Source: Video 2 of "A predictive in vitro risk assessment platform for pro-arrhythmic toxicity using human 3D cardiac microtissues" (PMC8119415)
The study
The authors let cardiomyocytes derived from human induced pluripotent stem cells, generally with 5% human cardiac fibroblasts, self-assemble into scaffold-free spheroids (microtissues) in agarose microwells. They record action potentials optically to judge how compounds alter them.

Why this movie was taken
It is part of the basic electrical characterization. Microtissues are loaded with the voltage-sensitive dye di-4-ANEPPS, so the signal reports membrane potential; no contraction blocker is mentioned. Two panels are stacked: top, labelled SPONTANEOUS; bottom, labelled PACED AT 0.5HZ (one field-stimulation pulse every 2 s). The image is false-coloured from dark blue to yellow; no colour bar is given, and the exact processing and sign of the signal are not stated. The printed clock runs from 0.000 to 7.980 s. The camera ran at 979 frames/s; the movie shows fewer frames. The stated field of view is about 1.2 x 1.2 mm, typically holding four microtissues. No test compound is mentioned. Whether both panels show the same field, and whether the cardiomyocytes were lactate-purified, is not stated.

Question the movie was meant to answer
What optical voltage signals do the microtissues show without pacing and with pacing, when, and where in the field?

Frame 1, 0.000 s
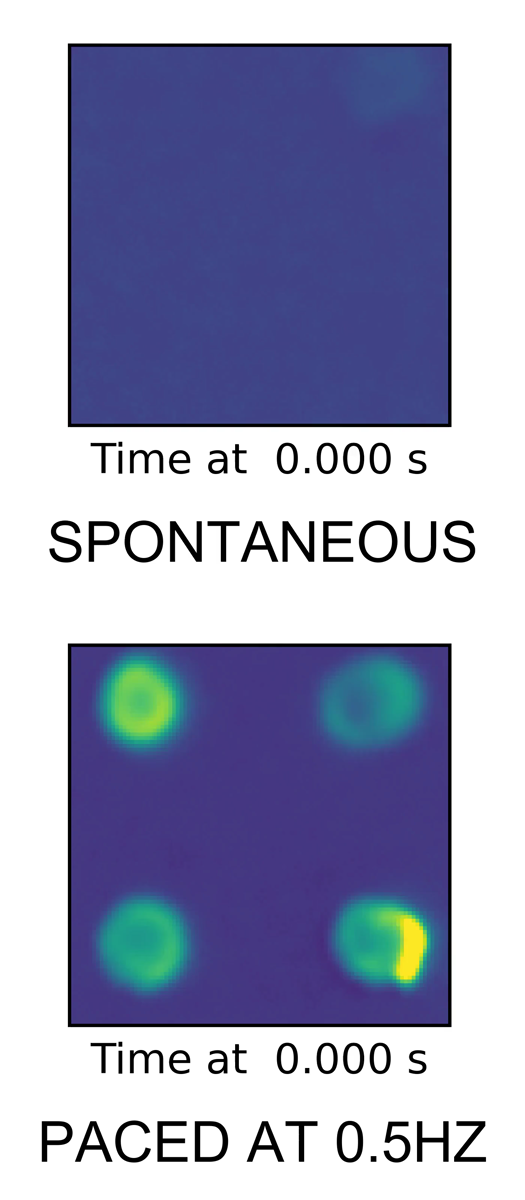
Each microtissue is a ball of human iPSC-derived cardiomyocytes, probably with a few fibroblasts, whose gap junctions should let it fire as one electrical unit. In such cells, sodium current drives the upstroke, L-type calcium current sustains the plateau, and potassium currents such as hERG repolarize the membrane. Their immature pacemaking, through If, calcium cycling and weak IK1, often lets them beat unprompted. Di-4-ANEPPS in the membrane reports this voltage, and the movie compares the tissues' own rhythm with one imposed every 2 s.

In the paced panel, all four separate microtissues carry signal together at clock zero. They have no tissue bridge between them, so a shared field pulse is the likely cause, and they are probably depolarized, in upstroke or plateau. One frame cannot prove this; a return to background would. The spontaneous panel is almost uniform, with only a faint patch in one corner. If microtissues sit there, resting dye fluorescence has been subtracted and most are electrically quiet, while the corner one may be finishing or starting an action potential.

The intense crescent on one paced microtissue's edge need not mean stronger depolarization: without a contraction blocker, a moving edge can mimic voltage, as can uneven dye loading or normalization.

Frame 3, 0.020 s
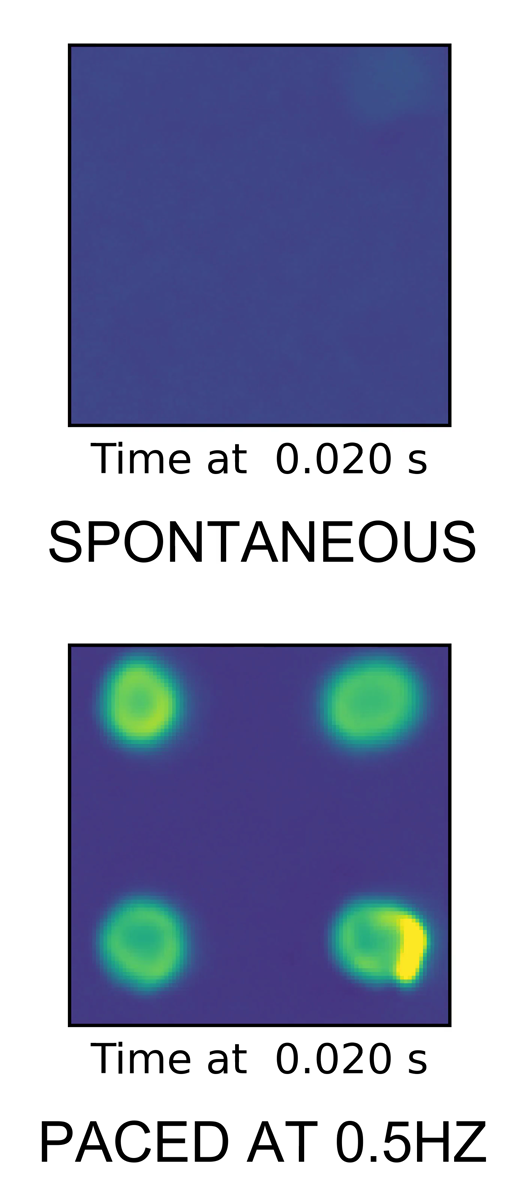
The paced microtissues are finishing the upstroke of a near-synchronous action potential. The one directly above the crescent-bearing tissue lags most: at clock zero its outer side, away from its neighbours, led a weaker centre and inner side, and 20 ms later the whole ball is strongly and almost evenly depolarized. Excitation probably spread from that side across the ball through gap junctions, though a field pulse can also depolarize one side first. The two lower microtissues gain less, and the fourth hardly changes, as expected if it is already near its peak. A rise this fast fits sodium-driven depolarization giving way to L-type calcium current.

Contraction usually lags the upstroke, so movement is an unlikely cause of this rise. The crescent, already present this early, is therefore unlikely to be this beat's contraction; a resting edge offset from the reference image, uneven dye or normalization could each produce it.

The spontaneous corner patch is unchanged, making an upstroke there unlikely; late repolarization or a residual baseline remains possible.

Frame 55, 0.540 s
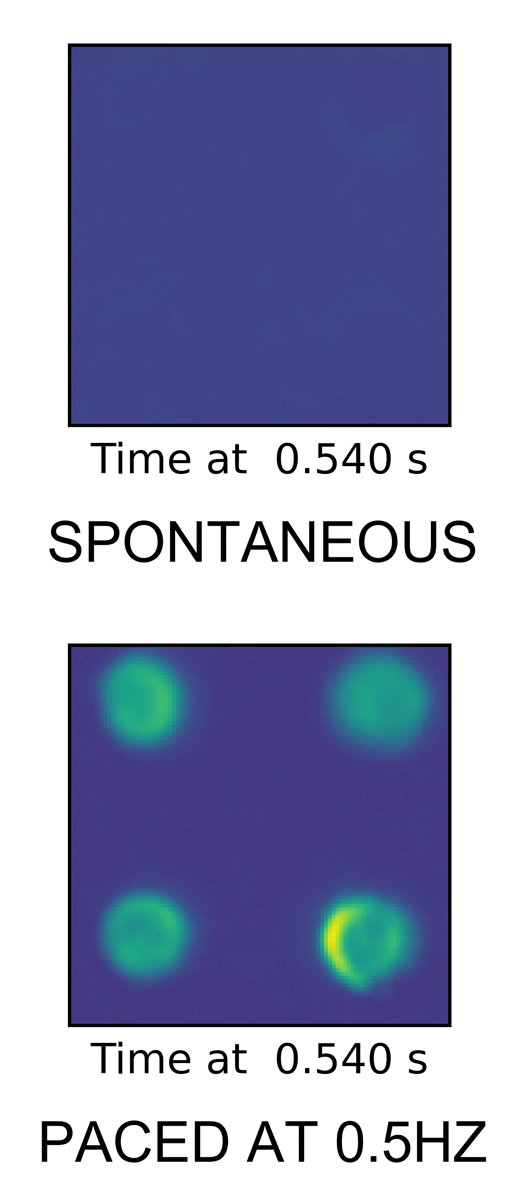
The paced microtissues are now in a long plateau and gradual repolarization. Signal falls smoothly in all four but stays well above background after half a second. Probably L-type calcium current is inactivating while hERG and other potassium currents grow, although residual dye signal could contribute to what remains. The tissue above the crescent-bearing one and the one diagonal to it keep about three-quarters of their peak interior signal, while the two lower ones keep about four-fifths. The diagonal tissue declines steadily from early on and now holds more signal on one side, which could be local voltage or movement; the one above the crescent holds its plateau better at first, then starts to drop.

The crescent-bearing tissue moves mechanically. Its outer-edge crescent fades from about 0.1 s while the opposite edge brightens; the two match near 0.28 s, and the inner crescent dominates by 0.36 s as the ball shifts toward its neighbour. A shifting or deforming edge explains this swap better than a voltage wave or uneven dye. Contraction is likely, but these edges cannot be read as action potentials.

In the spontaneous panel, the corner patch fades by about 0.2–0.28 s, consistent with late repolarization. Only a faint arc follows, possibly movement, and no new upstroke appears.

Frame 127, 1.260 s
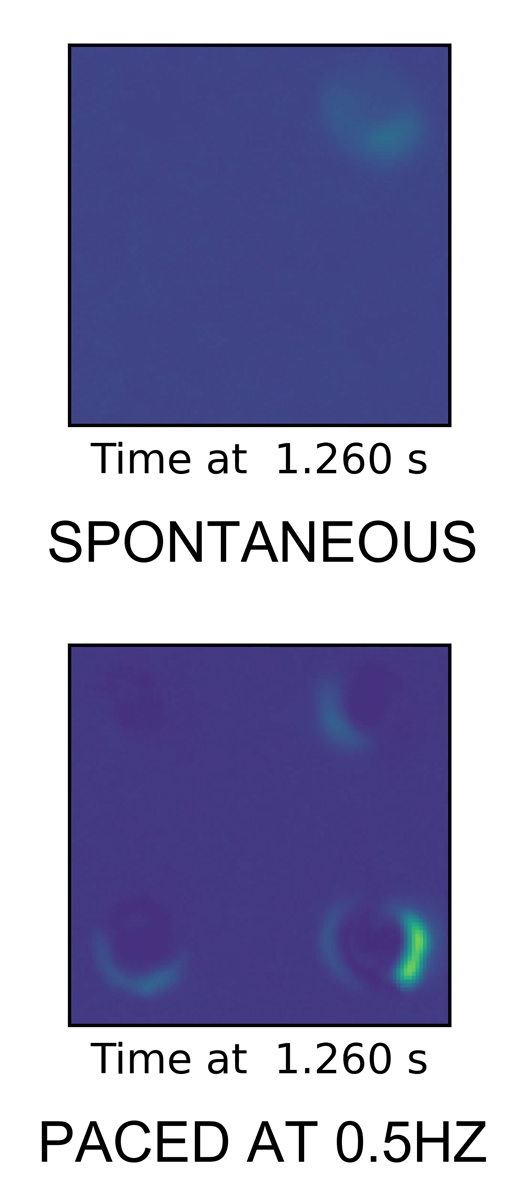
All four paced microtissues finish repolarizing, so the whole-ball signal at clock zero was a genuine action potential. The one above the crescent-bearing tissue is half repolarized first, at about 0.63 s; the two lower ones follow at about 0.68–0.70 s. The fourth, diagonal to the crescent-bearing tissue, reaches half at about 0.72 s, still keeps about a fifth of its signal at 0.78 s and is dark by 0.90 s. This spread probably reflects different balances of calcium and potassium currents.

Mechanical relaxation follows: edges bright on one side and dark on the other reverse polarity between about 0.9 and 1.26 s, each tissue along its own axis, while its interior stays at background. The crescent-bearing tissue regains its outer crescent, so the one at clock zero probably marked its relaxed position relative to the reference image, rather than uneven dye.

The spontaneous corner tissue brightens over about 0.7 s, first as an arc, then more broadly. That is too slow for an upstroke; relaxation or pacemaker depolarization could explain it.

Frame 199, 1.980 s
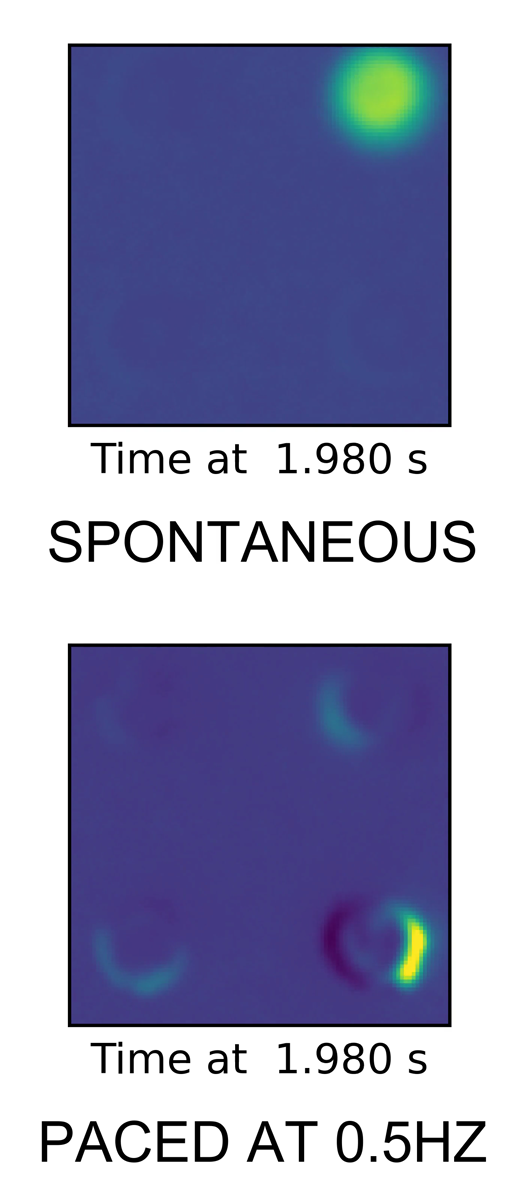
The corner microtissue in the spontaneous panel depolarizes slowly, then fires its own action potential. From about 1.0 s signal rises over the whole ball, not only at the lower arc, and it accelerates until the interior stands at roughly a sixth of its later peak at 1.56 s. Simple sliding of the ball should darken some part of it, so a pacemaker depolarization, probably driven by If and calcium cycling, is the best reading, with some movement at the arc. In hiPSC-derived pacemaker cells such a slow diastolic depolarization precedes each beat [PMC8245366]. The upstroke then takes about one 20 ms step, 1.58 to 1.60 s, and reaches all parts of the ball alike, which fits sodium-driven firing of well-coupled cells; a calcium-supported plateau dims gradually through 1.980 s. No upstroke occurred from clock zero until this one, so its cycle exceeds 1.5 s. Very faint outlines suggest that three other microtissues are present but not firing. Automaticity therefore probably varies between tissues, and one tissue's beat does not recruit the others.

The paced microtissues stay electrically at rest, with no extra beat before the next expected pulse. The crescent-bearing one keeps relaxing: its outer edge brightens and opposite edge darkens until about 1.7 s, then both nearly settle, supporting the relaxed-position reading.

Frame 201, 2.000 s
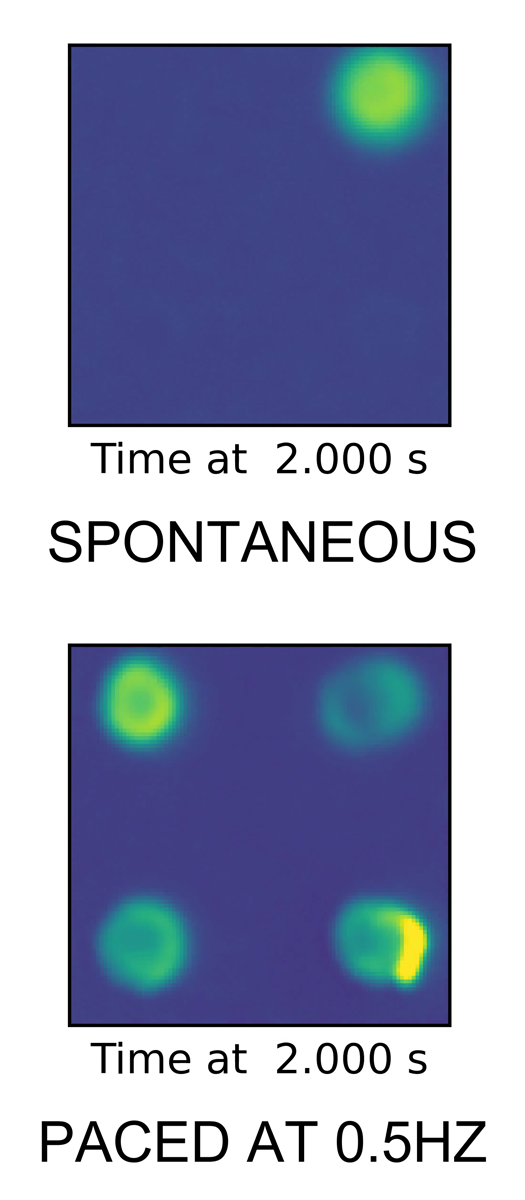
The paced microtissues fire a second action potential on schedule, 2.0 s after the first. All four interiors jump from background to depolarized within 20 ms, which fits a field pulse bringing cardiomyocytes to threshold and opening sodium channels. With no tissue bridging them and no beat in between, this near-synchrony strongly supports one-to-one capture.

The activation pattern also repeats. The microtissue diagonal to the crescent-bearing one is again the strongest and already near its peak, while the one above the crescent again lags: its outer side has completed about two-thirds of its rise and its inner side about a quarter. Both lower tissues also lead on the side facing that same way. That reproducibility points to fixed causes, such as field orientation, local excitability or gap-junction coupling. Rims exceed centres in several tissues, but they do not lead as a ring, so uneven dye or optical depth explains them better than surface-first firing.

The crescent was there before this upstroke, so it is a position signal on which voltage is now superimposed.

In the spontaneous panel, the corner tissue stays in its plateau and nothing else fires. Very faint rings still mark neighbours there, probably present but silent.

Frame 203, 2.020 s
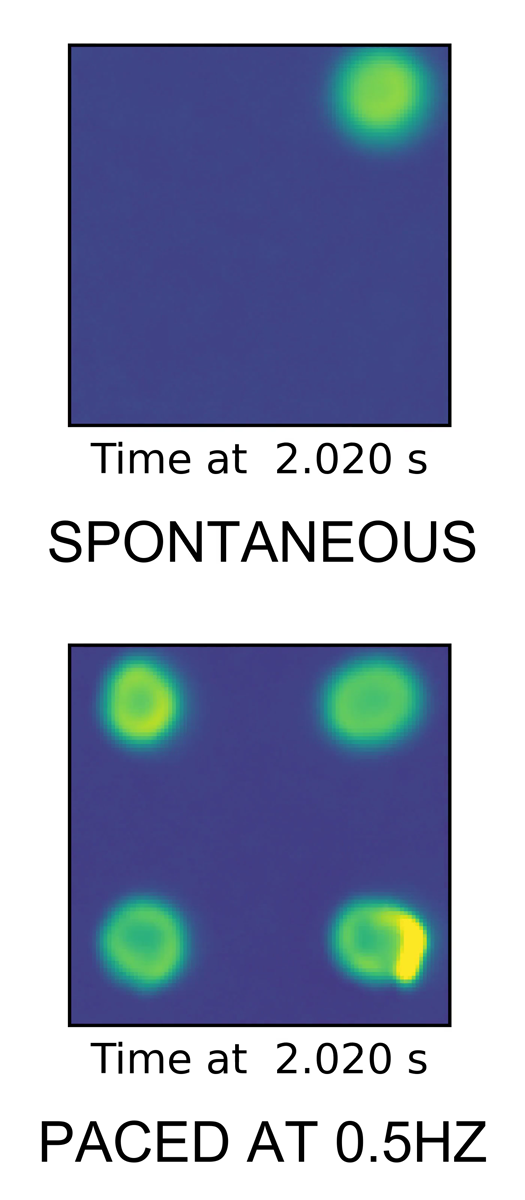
The paced microtissues complete their second upstroke within 20 ms, much as they did in the first beat. The one above the crescent-bearing tissue changes most: its dim centre and inner side catch up with its outer side, until the whole ball is almost evenly depolarized. This fits gap-junction current recruiting the remaining cardiomyocytes, but the sampling is too coarse to exclude different parts reaching threshold at slightly different times in the field. The two lower tissues gain moderately and the diagonal one barely changes, so it is probably already near its peak.

Rims still exceed centres in those three tissues after the rise slows, as expected if poorer dye penetration or optical depth, rather than timing, sets that pattern. The crescent stays on the same edge, with no clear displacement yet, as expected if contraction lags excitation.

The spontaneous corner tissue remains in its plateau, and no neighbour fires.

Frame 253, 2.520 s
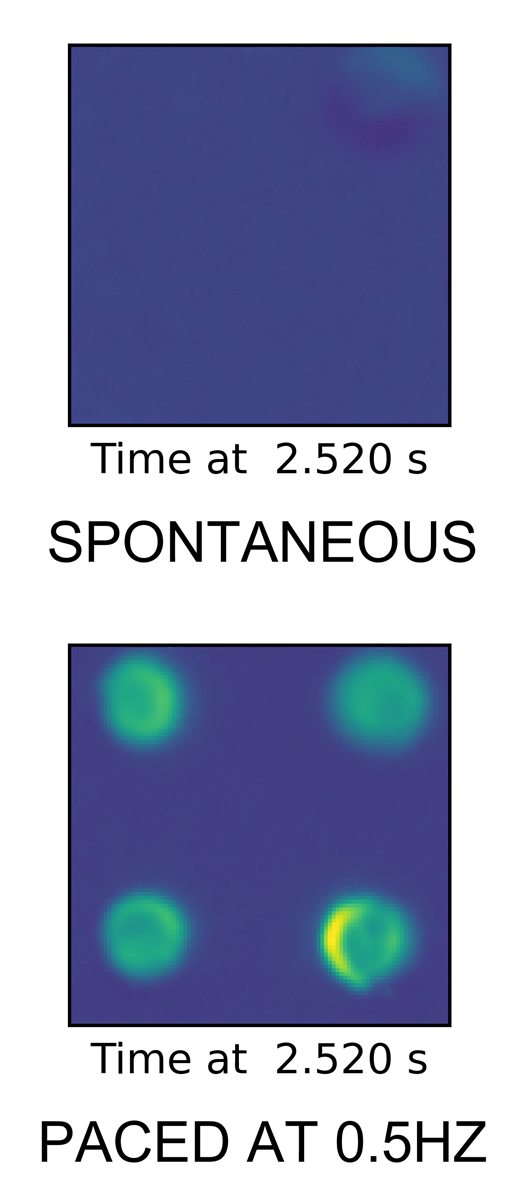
The spontaneous corner microtissue ends its action potential. Its signal falls slowly to 2.10 s, then rapidly, and most is gone by 2.28 s, roughly 0.7 s after its upstroke. This acceleration fits late repolarization, with hERG and other potassium currents probably overtaking waning L-type calcium current. A dark inner edge opposite a faint outer one remains, then weakens after 2.36 s. That pairing suggests lingering contraction and relaxation rather than voltage, so the similar patch at clock zero may have been partly mechanical too.

The paced microtissues stay in a declining plateau; as in the first beat, the one above the crescent-bearing tissue and the diagonal one have fallen furthest, to just under three-quarters, so this difference repeats. The crescent-bearing tissue's inner edge begins to brighten by about 2.12 s, matches the fading outer crescent near 2.26 s and then dominates as the ball shifts toward its neighbour. Motion that starts about 0.1 s after excitation and is half complete by about 0.3 s fits excitation–contraction coupling: calcium entry probably triggers store release and myofilament shortening while the membrane remains depolarized.

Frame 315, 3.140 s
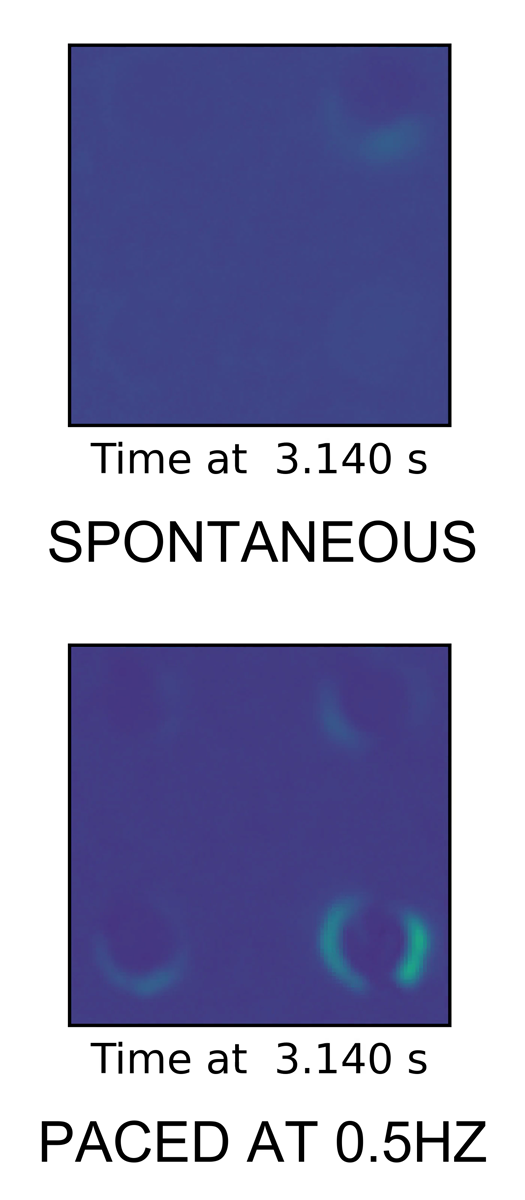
The paced microtissues finish their second action potential in the same order as the first. The one above the crescent-bearing tissue fades first; by 2.72 s, it and both lower tissues have lost most of their interior signal, while the diagonal one stays elevated and repolarizes by 2.84 s. This repeated order suggests stable, tissue-specific balances of calcium and potassium currents. All four nevertheless reach half repolarization about 20 ms sooner than in the first beat, so the action potential shortens slightly, perhaps by adaptation to the pacing rate.

Mechanical recovery trails voltage by about 0.2–0.4 s. Paired bright and dark edges remain after the interiors reach background, weaken by 3.04 s and reverse by 3.14 s. Cytosolic calcium is probably still being cleared by SERCA and sodium–calcium exchange after repolarization. The crescent-bearing tissue briefly shows both edges bright, which suggests that it changes shape as well as shifting.

The spontaneous corner tissue also relaxes: its edge pattern reverses between 2.62 and 2.84 s, then holds without an upstroke. Its interior stays at or slightly below background, so the arc is probably mechanical, and the whole-ball rise before its beat was a separate, voltage-like signal.

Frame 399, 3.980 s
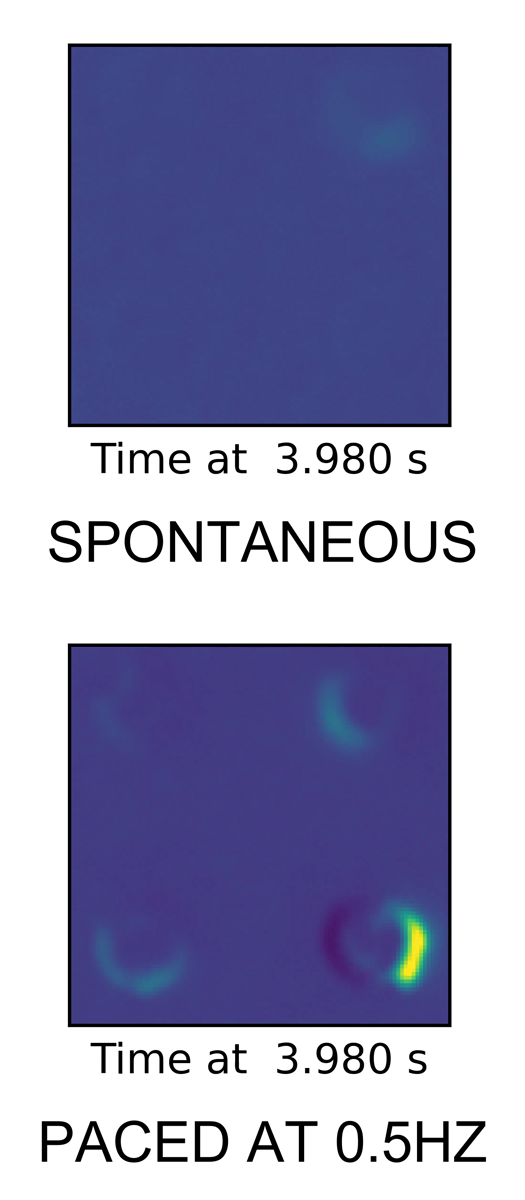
A second spontaneous microtissue, directly beneath the corner one, shows a slow, very small signal over its whole disc. It becomes visible around 3.0 s, is strongest at about 3.6–3.7 s and is back at background by about 4.0 s, without an upstroke, and reaches only about 4% of the corner tissue's action-potential signal. A filled disc without a bright/dark edge pair fits voltage better than sliding, so a subthreshold depolarization that fails to reach threshold is possible; drift, slow focus change or a weakly reported signal would look similar. The slow rise and faster fall are the reverse of an action potential's shape, so I do not count it as a beat.

The corner tissue's edge arc holds nearly steady with no new upstroke, putting its cycle above 2.3 s, while its interior creeps just above background.

The paced microtissues remain electrically at rest. The crescent-bearing one completes relaxation quickly at first, losing its inner bright edge by 3.42 s, then almost settles by 3.70 s. This matches the first beat, and probably reflects calcium clearance and elastic recoil before the next pulse.

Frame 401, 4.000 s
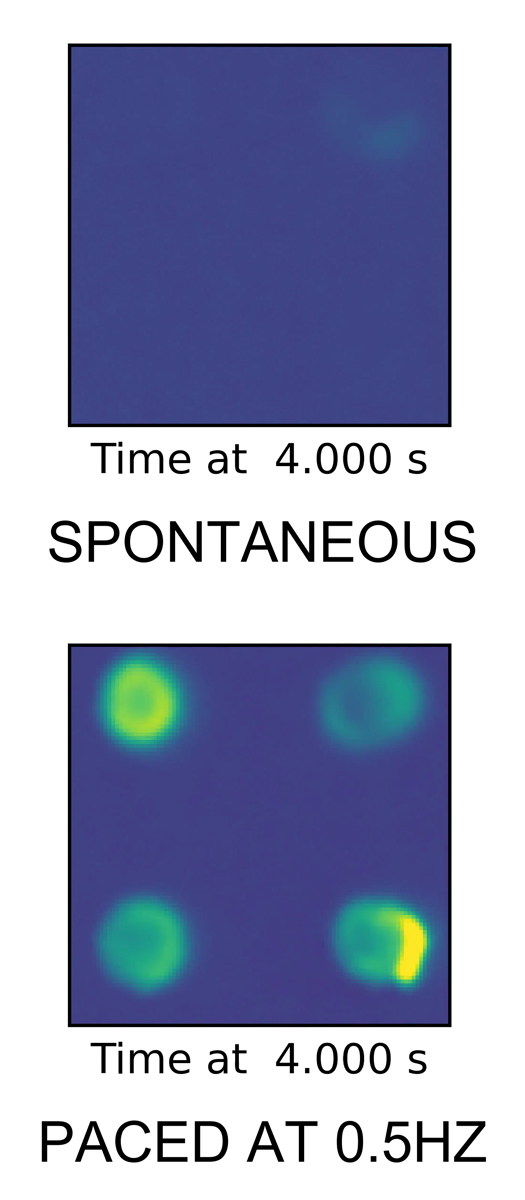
The paced microtissues fire a third action potential, again 2.0 s after the last, so one-to-one capture holds across three beats. All four interiors rise from background within 20 ms, as expected when a field pulse brings sodium channels to threshold. The diagonal tissue is again strongest, and the one above the crescent-bearing tissue again lags.

The lagging tissue's inner rim was already bright before the pulse, probably from incomplete relaxation, so the outer-to-inner delay is larger than it looks: measured from their own pre-pulse levels, the outer side has completed about two-thirds of its rise and the inner side under a quarter. In the crescent-bearing tissue, the inner edge climbs from below background, so depolarization there is understated, although it still lags the centre. The diagonal tissue had almost no edge signal beforehand, so its bright rim needs another cause, such as dye penetration.

In the spontaneous panel, the corner tissue shows only its residual arc and has gone about 2.4 s without firing. If the paced tissues are similarly slow, 0.5 Hz outpaces their own rhythm, which would explain the absence of extra beats.

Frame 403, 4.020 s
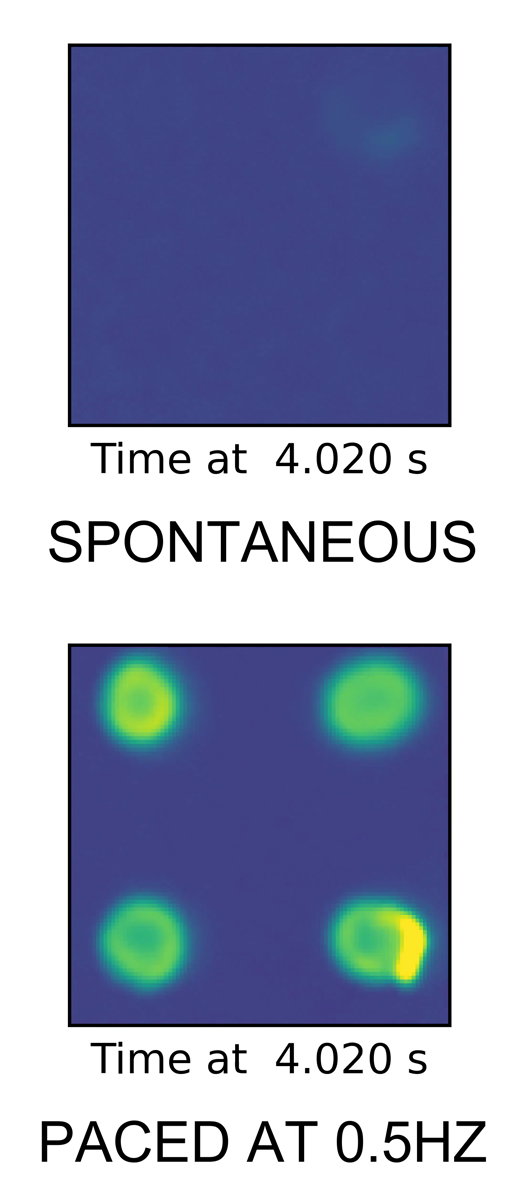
The paced microtissues complete their third upstroke, and again the lagging one above the crescent-bearing tissue changes most. Its centre and inner side, still weakly depolarized at 4.000 s, catch up with its outer side within 20 ms, so the late cells are recruited on every beat. The two lower tissues gain moderately, while the diagonal one barely changes and is probably near its peak.

The tissue beside the crescent-bearing one also began unevenly: the side facing that neighbour led, and the far side has now caught up. The crescent-bearing tissue does the same, with its outer side ahead. Leading sides in these three tissues face the same way across the field, although that side is outer in two and inner in one, and the gradient remains once the edge signal present before the pulse is allowed for. This favours field orientation starting excitation on one side, with gap-junction current helping to complete it, rather than a general spread from surface to centre.

The spontaneous corner tissue shows only its faint arc, with no upstroke.

